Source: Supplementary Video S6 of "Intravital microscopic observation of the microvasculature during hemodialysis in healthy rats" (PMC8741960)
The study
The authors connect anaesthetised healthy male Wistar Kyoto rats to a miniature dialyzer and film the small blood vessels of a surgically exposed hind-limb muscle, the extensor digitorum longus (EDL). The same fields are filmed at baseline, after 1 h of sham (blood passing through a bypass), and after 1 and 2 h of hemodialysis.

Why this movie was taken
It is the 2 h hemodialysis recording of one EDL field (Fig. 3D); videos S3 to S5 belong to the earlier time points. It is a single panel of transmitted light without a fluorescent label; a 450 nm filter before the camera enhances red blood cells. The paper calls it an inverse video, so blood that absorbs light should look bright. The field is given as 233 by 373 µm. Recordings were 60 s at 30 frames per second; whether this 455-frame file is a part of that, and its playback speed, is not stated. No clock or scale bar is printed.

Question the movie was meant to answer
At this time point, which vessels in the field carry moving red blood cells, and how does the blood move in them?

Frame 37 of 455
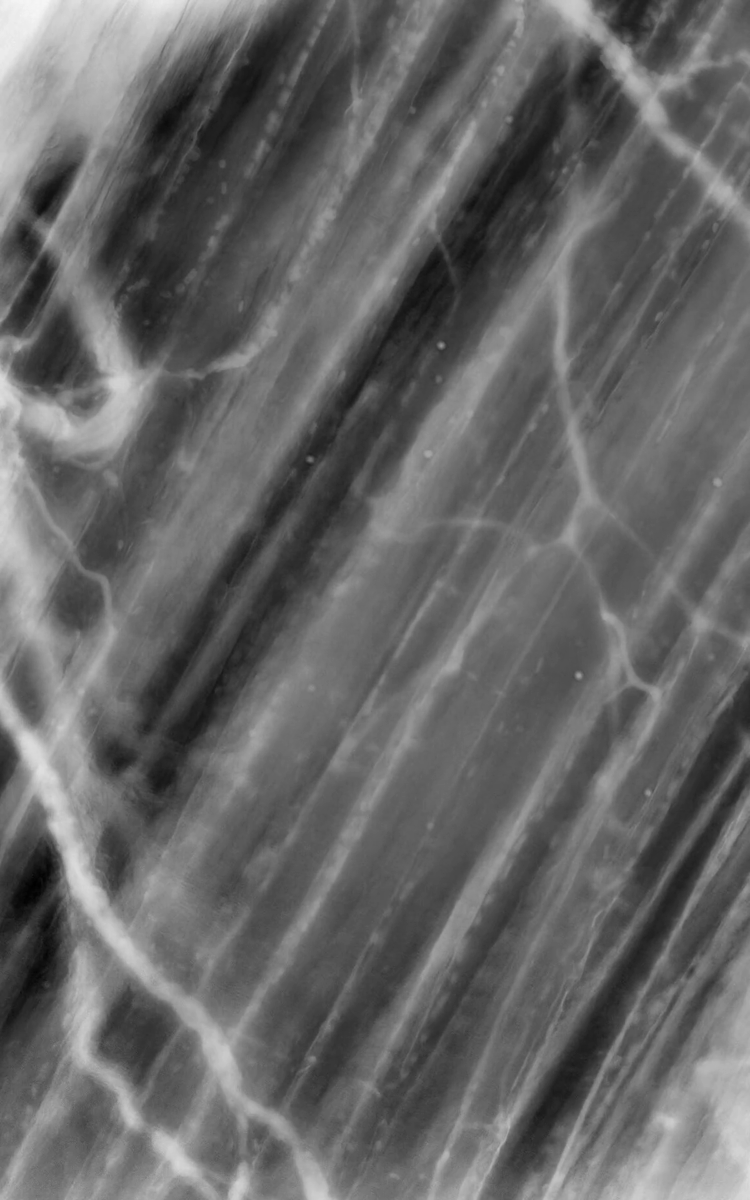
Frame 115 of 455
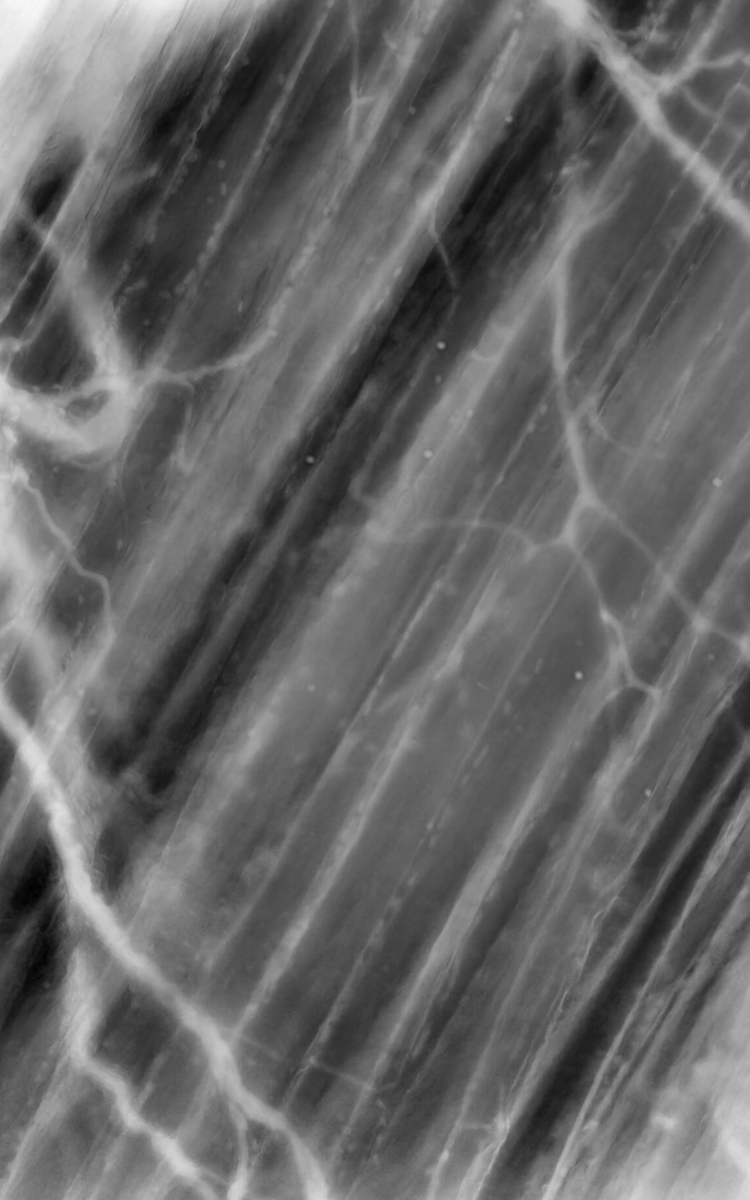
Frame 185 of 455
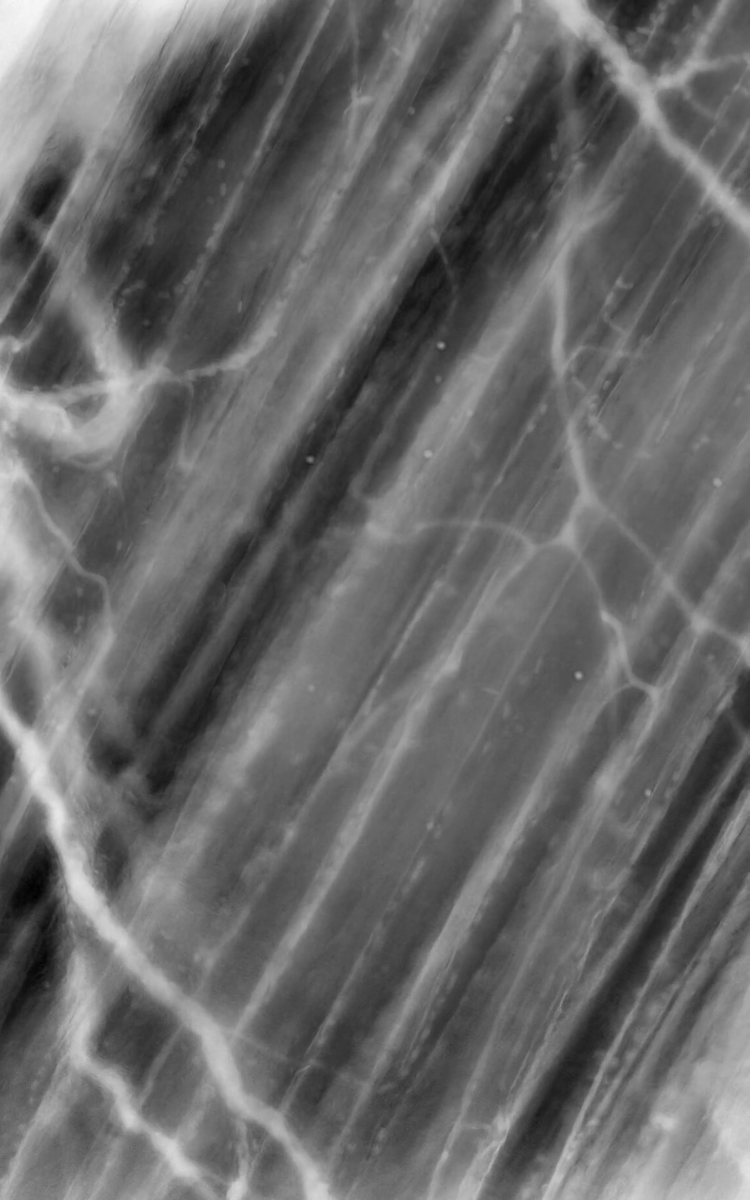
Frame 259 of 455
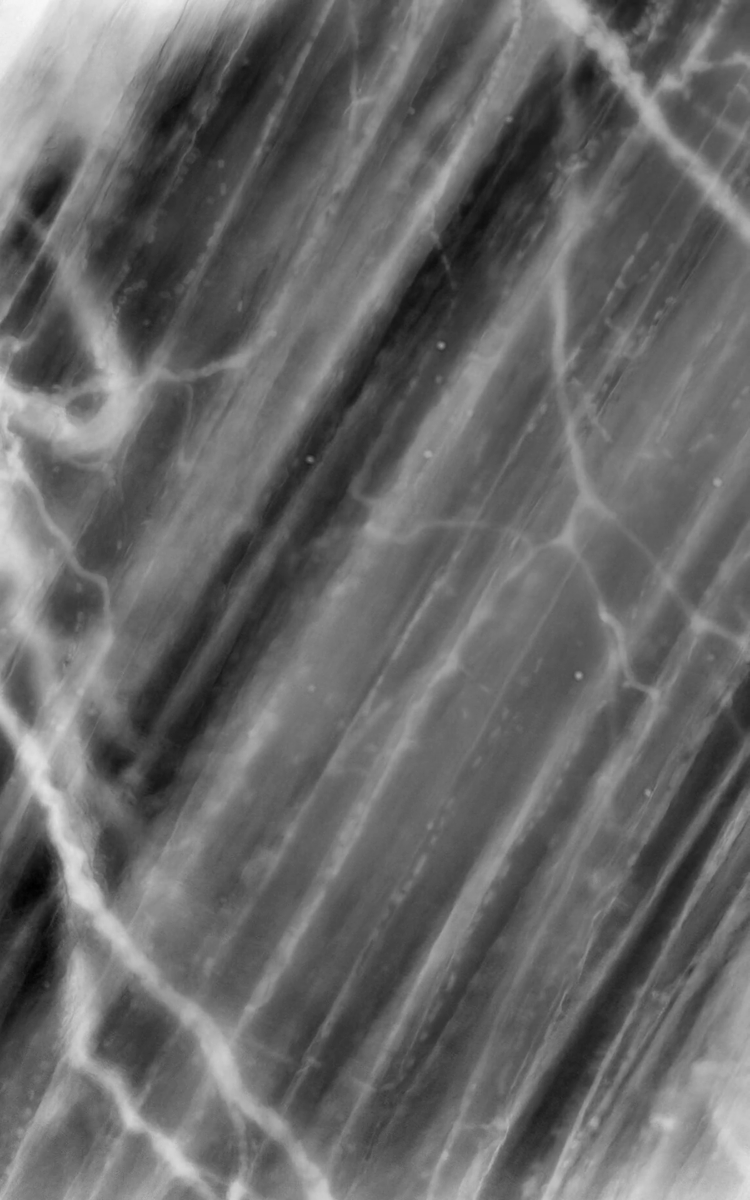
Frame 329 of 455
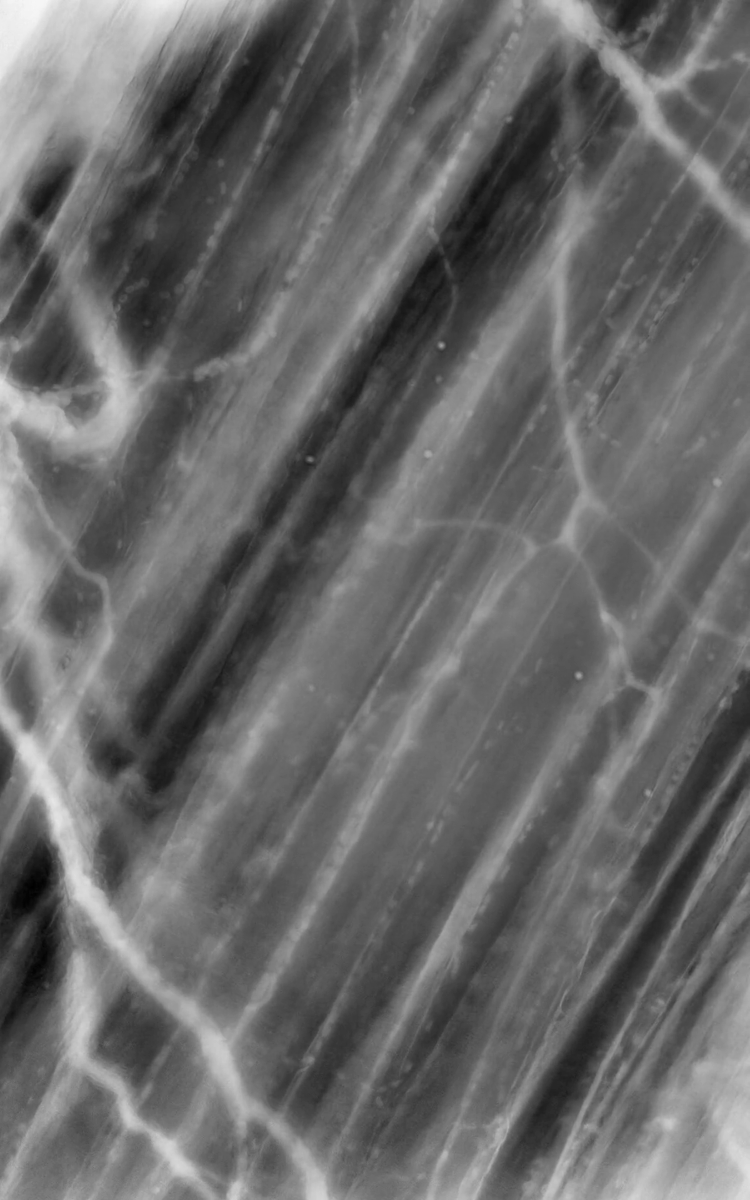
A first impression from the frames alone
Slowly drifting cell-rich and cell-poor bands persist at a junction while blood keeps flowing. The kymograph shows smooth bands lasting about 260 frames. A cell-poor wedge widens from about 91 to 185 and is then gradually filled until about 230-270. Individual cells pass through neighbouring vessels within a few frames, so this structure changes far more slowly than the blood moves. Plasma gaps arriving up the fine branch notch only the cell-rich band near 80 and 222, which suggests that this band is the branch's own stream. The wedge may be a second, cell-poor stream whose share changes slowly, making it a readout of the flow ratio of two inlets. It could also be a slowly refilling recirculation pocket or stagnant sediment. The background does not explain it.

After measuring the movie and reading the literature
Stalled muscle capillary outlet with growing pale gap
At one junction in a rat muscle, blood in one vessel almost stopped three times while its feeding branch kept flowing out through a neighbouring vessel, and in one of those three stops a pocket with few red cells slowly widened at the vessel's mouth.

First, what could not be done or came out against the reading. There is no plasma label, no pressure and no known frame rate, so the cause of the stalls and the content of the pocket are untested. Of three stalls, only one shows a clearly growing pocket. Another creeps equally fast with red cells packed at the mouth, and the third has a pocket without creep. The neighbouring limb reverses clearly in one of three running episodes, not in all.

What is seen is solid. At the left edge of the field a fine branch meets two vessels. The branch always flows toward the junction, in 8 of 8 phases, and its plasma gaps move at 9-14 px/frame. The segment running up to the thick vessel nearly stops in frames 1-27, 46-175 and, at its lower end, 250-302. In the second stall two features of the blood column creep at 0.098 px/frame, under 1% of branch speed. Between the passing stream and the column's tail the dark wedge widens from 6 to 25 px, as the tail moves 12 px away and the stream edge retreats 7 px. Sampled drift is 0.35 px at most, and static tissue shows no motion by the same test. So the wedge is real and lies in a nearly stopped vessel while blood passes its mouth.

The passing blood leaves by the left limb, which flows away from the junction in 3 of 3 stalls. The gap at frame 80 goes that way. After frame 308, when the up segment runs fast, the limb flows toward the junction in 9 of 9 windows; in frames 187-249, when it runs slowly, it does not. An earlier reversal at 30-44 is borderline.

The first reader was right about slow bands and a cell-poor wedge, and partly right about a stagnant pocket. A second inlet stream is not what is seen. A flow-ratio readout is weakened, since two stalls with the same creep look opposite at the mouth.

Plasma skimming is my best guess for the pocket, at about even odds. Flow balance, side inflow higher up, or a plug could cause the stalls.

The same place in the sham movie has a cell-poor episode, but not a proven stall. Creeping columns exist in one other capillary here and one in the 1 h movie, so slow columns are not special to this junction.

The parts of the paper read, with Figures 2-4 and the supplement, do not describe this. The nearest work opened, PMC9270315, models links with zero or reversing flow. What remains new is one filmed example.

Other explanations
1. Two parallel streams with a boundary that reads the inlet flow ratio (first reader): about 10%. For: stream edge follows branch brightness (Spearman 0.38). Against: during the wedge the left limb is an outlet, and the pocket lies behind a moving column; equal creep gave a pocket in B and none in C. Flow ratio itself was not measured (no volumes or plasma tracer).
2. Recirculation pocket: about 10%. For: the passing stream borders it. Against: no circulating texture seen, tail moves one way. No tracer test possible.
3. Settled stagnant cells: about 15%. For: A shows no creep. Against: B moves 12 px.
4. Side inflow at the upper end (frames 187-300, moving streaks at path rows 190-210) holding the lower segment still, or a downstream plug such as a leukocyte: either may cause the stalls; not separable. The slow dark object in the branch (frames 82-135) arrives after stall B began, so did not start it.
5. Drift, focus or an overlapping vessel: under 5% (38 tissue control).

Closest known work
PMC9270315 (opened, passages), nearest: model of a redundant vessel that can have zero flow or either direction, with a skimming threshold. Same: a low-flow or reversing link and cell exclusion. Differs: theory.
PMC11757897 (opened, passages): low-flow equilibrium with few or no red cells in a redundant vessel. Same: low flow with few cells. Differs: model; in stall C our vessel is cell-packed at low flow.
PMC4552763 (opened, passages): slow daughter can receive no cells; 6:1 gives full separation in simulation. Same: cell exclusion. Differs: no stall.
PMC8917159 (opened, passages): lingering cells admit only plasma to a side branch. Same: plasma entry. Differs: simulation.
PMC3224481 (not opened; abstract): stopped and intermittent capillaries beside perfused ones in sepsis. Same: intermittent flow. Differs: review.
Left as new: one filmed example in muscle joining a stall, a widening pocket and a limb that later reverses.

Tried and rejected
My first report said the neighbour reverses when the vessel reopens; narrowed, because frames 187-249 show running without reversal. It also suggested stall C barely creeps; wrong: profile matching gives 4 px in 40 frames, so the earlier -0.04 slope was a tracking failure. The claimed repeat at the same junction in S4 was withdrawn as a stall. Correlation speed of the branch in 85-165 (1.25 px/frame) and the gap fit near frame 35 were discarded. The pocket edge at frame 80 is unreliable because the branch itself is dark then. Units of µm and seconds not used: playback rate unstated.

